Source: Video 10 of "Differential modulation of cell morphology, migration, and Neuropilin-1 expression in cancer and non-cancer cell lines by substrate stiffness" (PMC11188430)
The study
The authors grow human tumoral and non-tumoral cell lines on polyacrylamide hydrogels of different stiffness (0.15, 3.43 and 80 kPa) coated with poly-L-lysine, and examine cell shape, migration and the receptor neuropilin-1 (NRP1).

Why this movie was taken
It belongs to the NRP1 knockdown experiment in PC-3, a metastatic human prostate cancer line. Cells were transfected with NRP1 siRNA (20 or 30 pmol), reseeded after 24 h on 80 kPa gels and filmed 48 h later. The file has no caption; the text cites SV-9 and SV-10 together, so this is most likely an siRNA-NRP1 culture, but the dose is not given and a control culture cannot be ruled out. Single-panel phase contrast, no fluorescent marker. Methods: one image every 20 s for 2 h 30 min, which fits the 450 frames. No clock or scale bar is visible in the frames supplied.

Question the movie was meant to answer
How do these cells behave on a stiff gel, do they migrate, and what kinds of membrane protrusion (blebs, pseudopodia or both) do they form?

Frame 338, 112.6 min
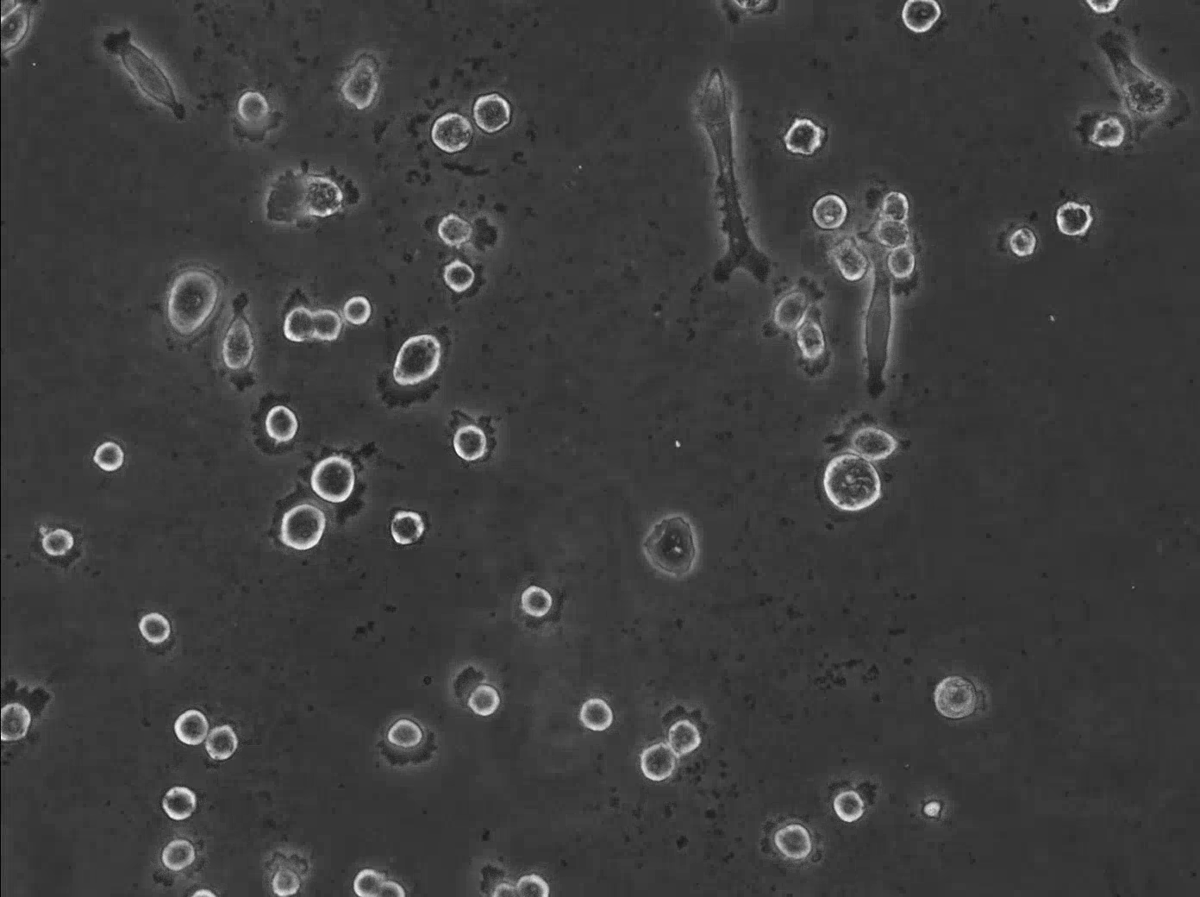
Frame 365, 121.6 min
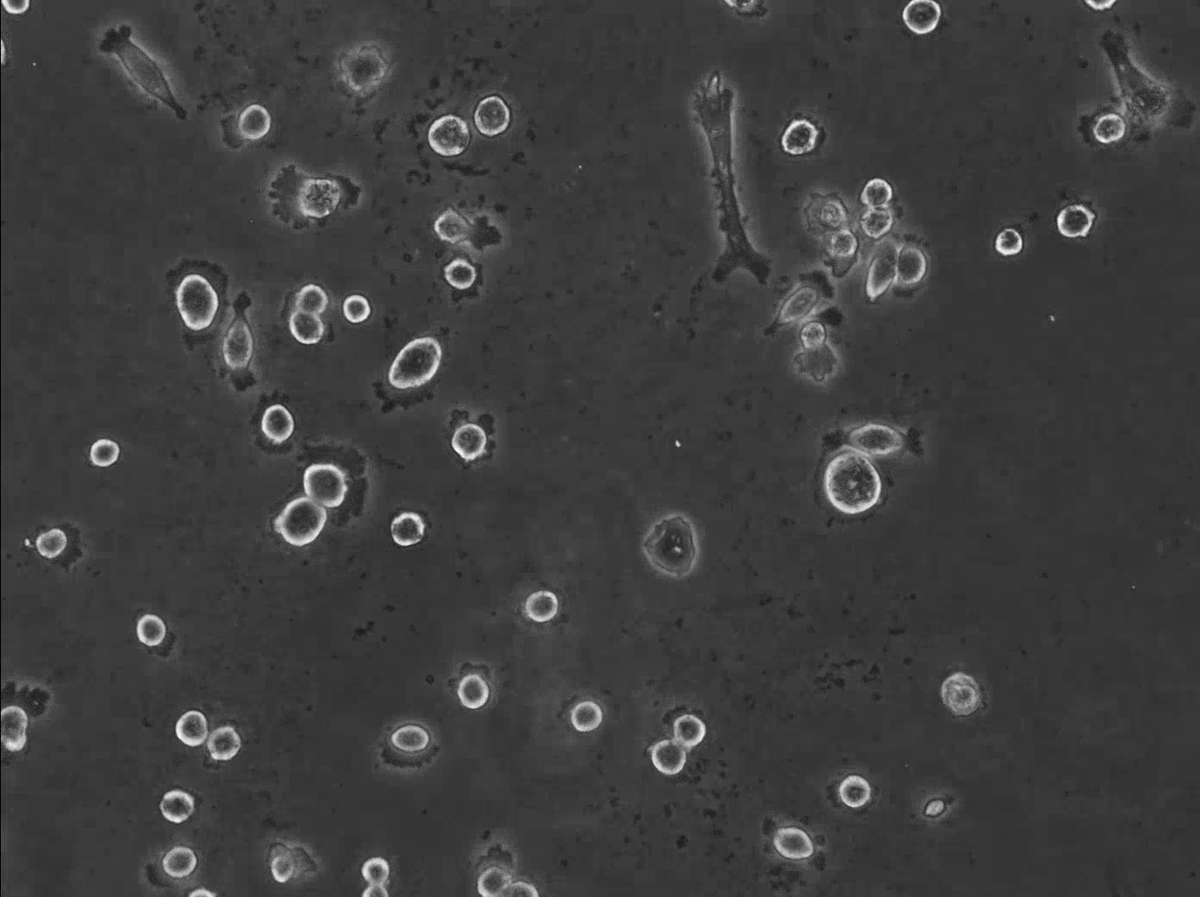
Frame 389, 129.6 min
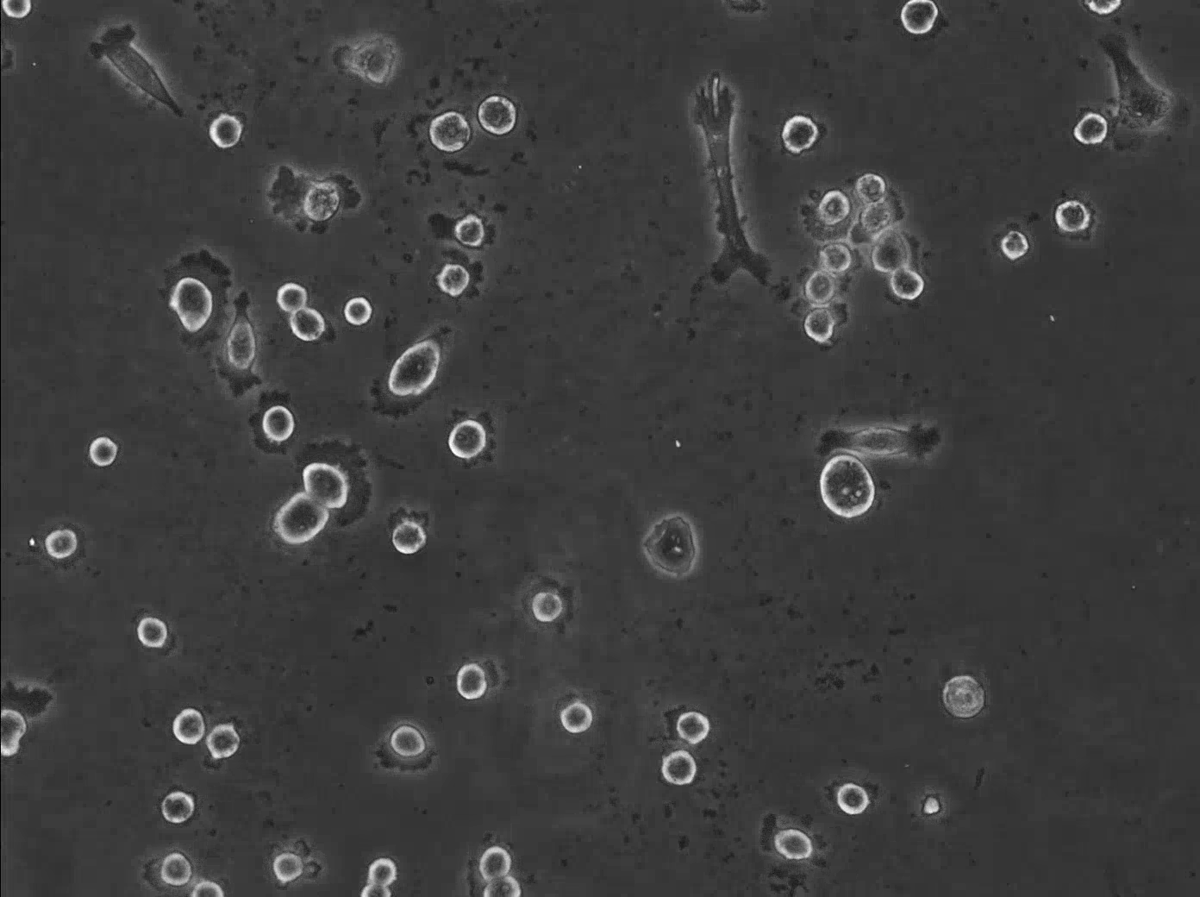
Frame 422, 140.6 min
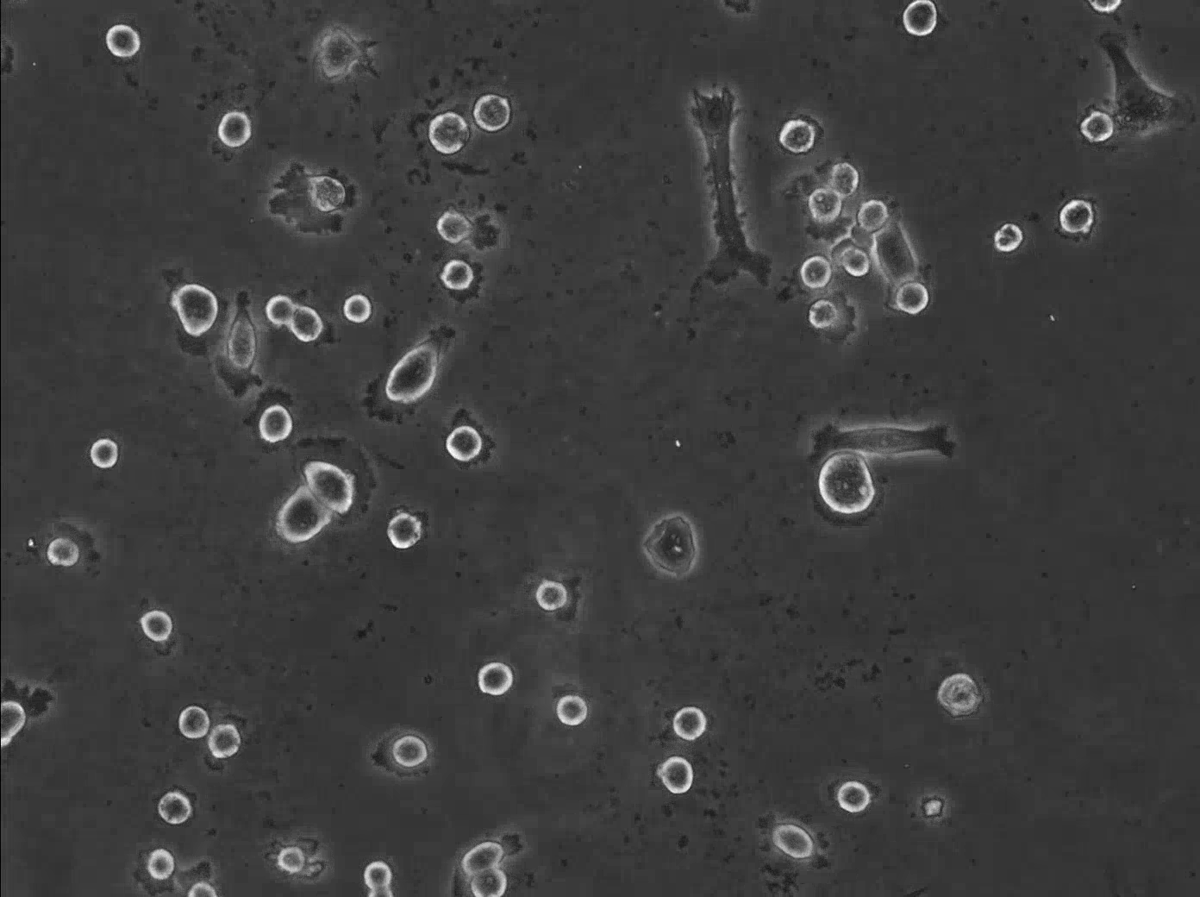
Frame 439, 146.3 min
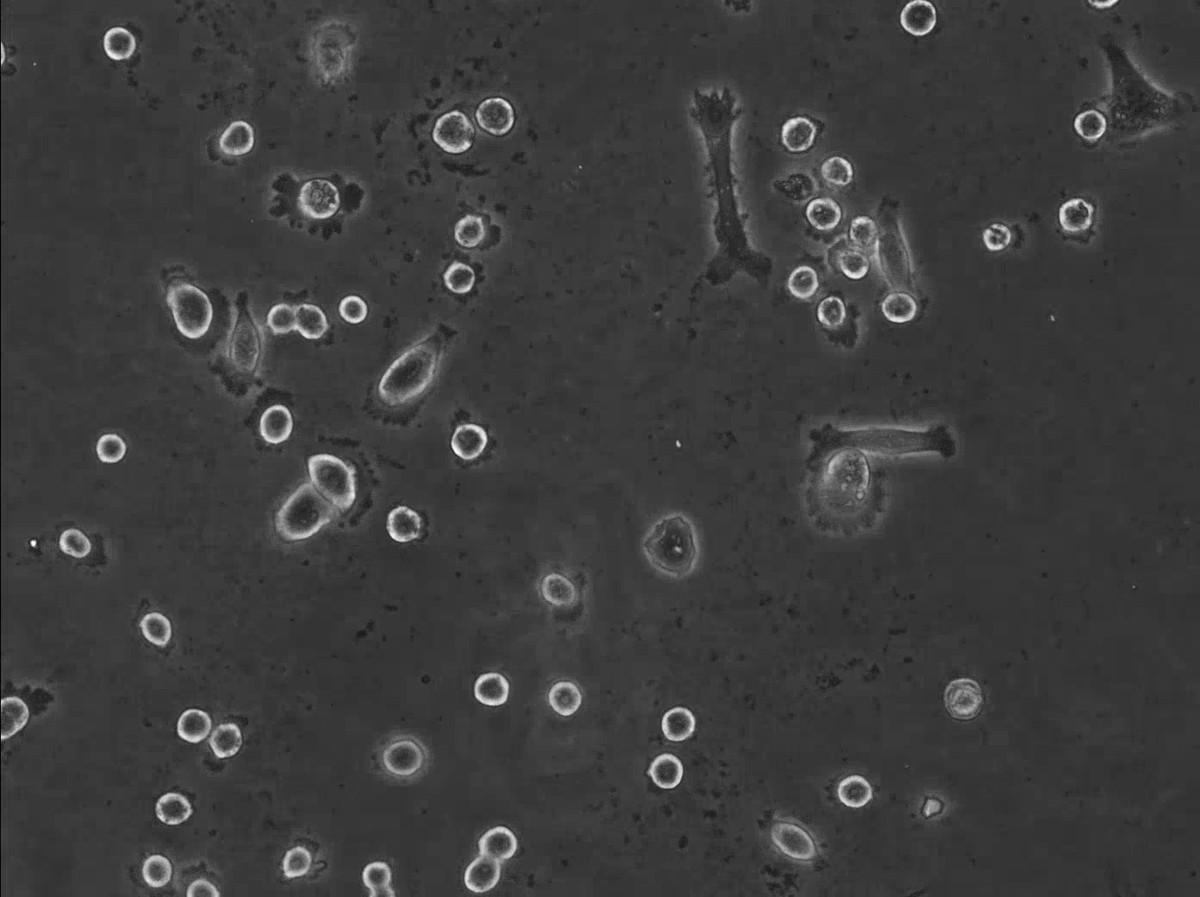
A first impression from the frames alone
A touching cell pair appears to turn in one direction through about half a turn. In the frames the pair lies side by side at about 111 min, is tilted at 115.6, upright at 120-124, tilted the other way at 128-141, and side by side again at 146-150 min. My notes logged two separate pivots; together the orientations fit one continuous turn of about 180 degrees in 35 min, in one sense, without lasting separation. Coherent rotation of cell doublets is known in other, mostly epithelial, cells (established knowledge). It would be unexpected here, where single cells keep losing their front. Inference: a cell contact may stabilise opposed polarity in two cells that cannot hold it alone. Alternatives are two unrelated pivots, or swapped identities between sampled frames.

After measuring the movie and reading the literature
One cancer cell circles around its touching neighbour
After sitting nearly still for about 105 minutes, one rounded prostate cancer cell travelled more than half a turn around its touching neighbour in one direction in about 44 minutes, and one pair in a sister movie turned more than half a turn the opposite way; these were 2 of 28 tracked pairs.

The first reader thought that two touching PC-3 cells might have made one continuous half turn. They did, and more. Frame-by-frame images show the larger left cell and the middle cell of a trio staying together while the middle cell moves from lower right, over the top, to the left. The pair's angle was steady to within 28 degrees for 105 min, then advanced about 224 degrees counter-clockwise in 44 min. Twenty of 22 two-minute steps were forward; the largest backstep was 6.5 degrees. The third cell took no part. A second, independent tracker gave 225 degrees. In 25 other pairs the largest change over 40 min was 122 degrees.

Such turns are rare: 2 of 28 tracked pairs exceeded half a turn. The other was 1 of 13 pairs in SV9, about 208 degrees clockwise in 40 min, followed by a 16-degree return. The opposite sense argues against flow and against a fixed handedness. None of 9 control pairs did so; one apparent case was a tracking error. With one movie per condition and these counts, nothing follows about NRP1.

The cause is untested: no movie here has a front or actin marker. What can be seen fits two opposed fronts poorly. The SV10 turn is lopsided: the larger cell ends 4 px from where it began, its partner 53 px away. Until f420 nearly all thin fringe belongs to the larger cell. It starts opposite the partner, reappears on another side at about f345, and then stays nearly fixed to the gel while the partner moves on. Fringe lies mainly on leading sides only at f346-420, not at the start or the end.

My reading, an inference for this pair only, is an anchored pivot cell with a satellite that is carried or crawls round it. Three measurements go against it. The turn begins about 7 min before the new fringe. Late fringe also lies near the satellite. In SV9 both cells move, the still point is nearer the smaller cell, and for part of the turn more fringe was assigned to the orbiting cell. Active crawling by the satellite remains a serious rival.

The source paper's passages, Figures 3 and 8 and supplement do not report pair rotation; Figures 4-7 were not opened. The nearest opened paper describes rotation of free epithelial colonies. What is left as new is a two-cell case in rounded PC-3 cells, found in a literature search that covered the topic poorly.

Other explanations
1. Two opposed fronts stabilised by contact (first reader's idea). About 15%. For: at f348-378 dark fringe lies on opposite sides of the pair, and 72-85% of fringe pixels at f346-420 lie on leading sides. Against: the leading share is 10-30% at f318-346, when the turn starts and is fastest, and 23% at f420-450; S has almost none of the leading fringe (0-8 px vs up to 64 px for B); SV9 gives 18-92% with no steady bias. The patch left of S may be B's old fringe. Pixel assignment near the junction and halo is imprecise, so this is weakened, not excluded.
2. S crawls actively over B's surface or edge. About 27%. For: B barely moves while S orbits. Against: no clear leading protrusion on S, though halo could hide one.
3. Push or pull from neighbours. About 11%. For: S nears the third cell at f336-348, near the fastest phase; a spread cell lies to the left after f426. Against: the turn continues after S leaves the third cell, which does not move.
4. Drift, flow or stage motion. About 1%. The third cell is static and SV9 turns the other way.
5. Swapped identities or two unrelated pivots. About 1%. Frame-level tracking shows one continuous course, with a pause at f386-400.

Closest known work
- Nearest opened: PMC9943890 (passages read): coherent rotation of freely expanding T84 epithelial colonies without confinement. Same: one-sense rotation of touching cells on an open surface. Different: cohesive epithelial colonies. Left as new here: a two-cell case in rounded PC-3 cells on a gel, lopsided in one pair. It cites Huang et al. 2005 on symmetry breaking in cell cohorts, which was not opened.
- PMC4686989 (passages read): model of coherent rotation under confinement; its references include Tanner 2012 and Wang 2013 on rotating mammary epithelium. Different: confined sheets, model only.
- PMC12387757 (opening of abstract seen, a check, not opened): carcinoma-line single cells with clockwise nuclear rotation. Different: single cells, fixed handedness; the two pairs here turn opposite ways.
- From memory, leads only: endothelial or fibroblast pairs rotating on adhesive islands, and MDCK doublet rotation. These are probably closer than anything opened.
Six searches found no paper on PC-3 pair rotation; most hits were off topic, so this is weak evidence of absence.

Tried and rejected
- First crop missed the trio through a coordinate error; discarded.
- First three-body tracker merged S with the left neighbour after f426 and overstated distance and angle; refitted.
- First pair screen broke the focal track at the merge and found only 121 deg; replaced, which recovers the whole turn.
- SV7 hit of 178 deg rejected: the frames show a small tilt and then separation.
- SV9 automatic value of 295 deg includes an earlier phase with spread cells; only the 208 deg round-cell part is claimed.
- Leading-edge test gave no steady bias for either pair; it went against two opposed fronts, and in SV9 also against the pivot reading.
- Debris spot as a drift check failed (nan); the still third cell was used instead.
- Micrometre values not given: no pixel size for this file.

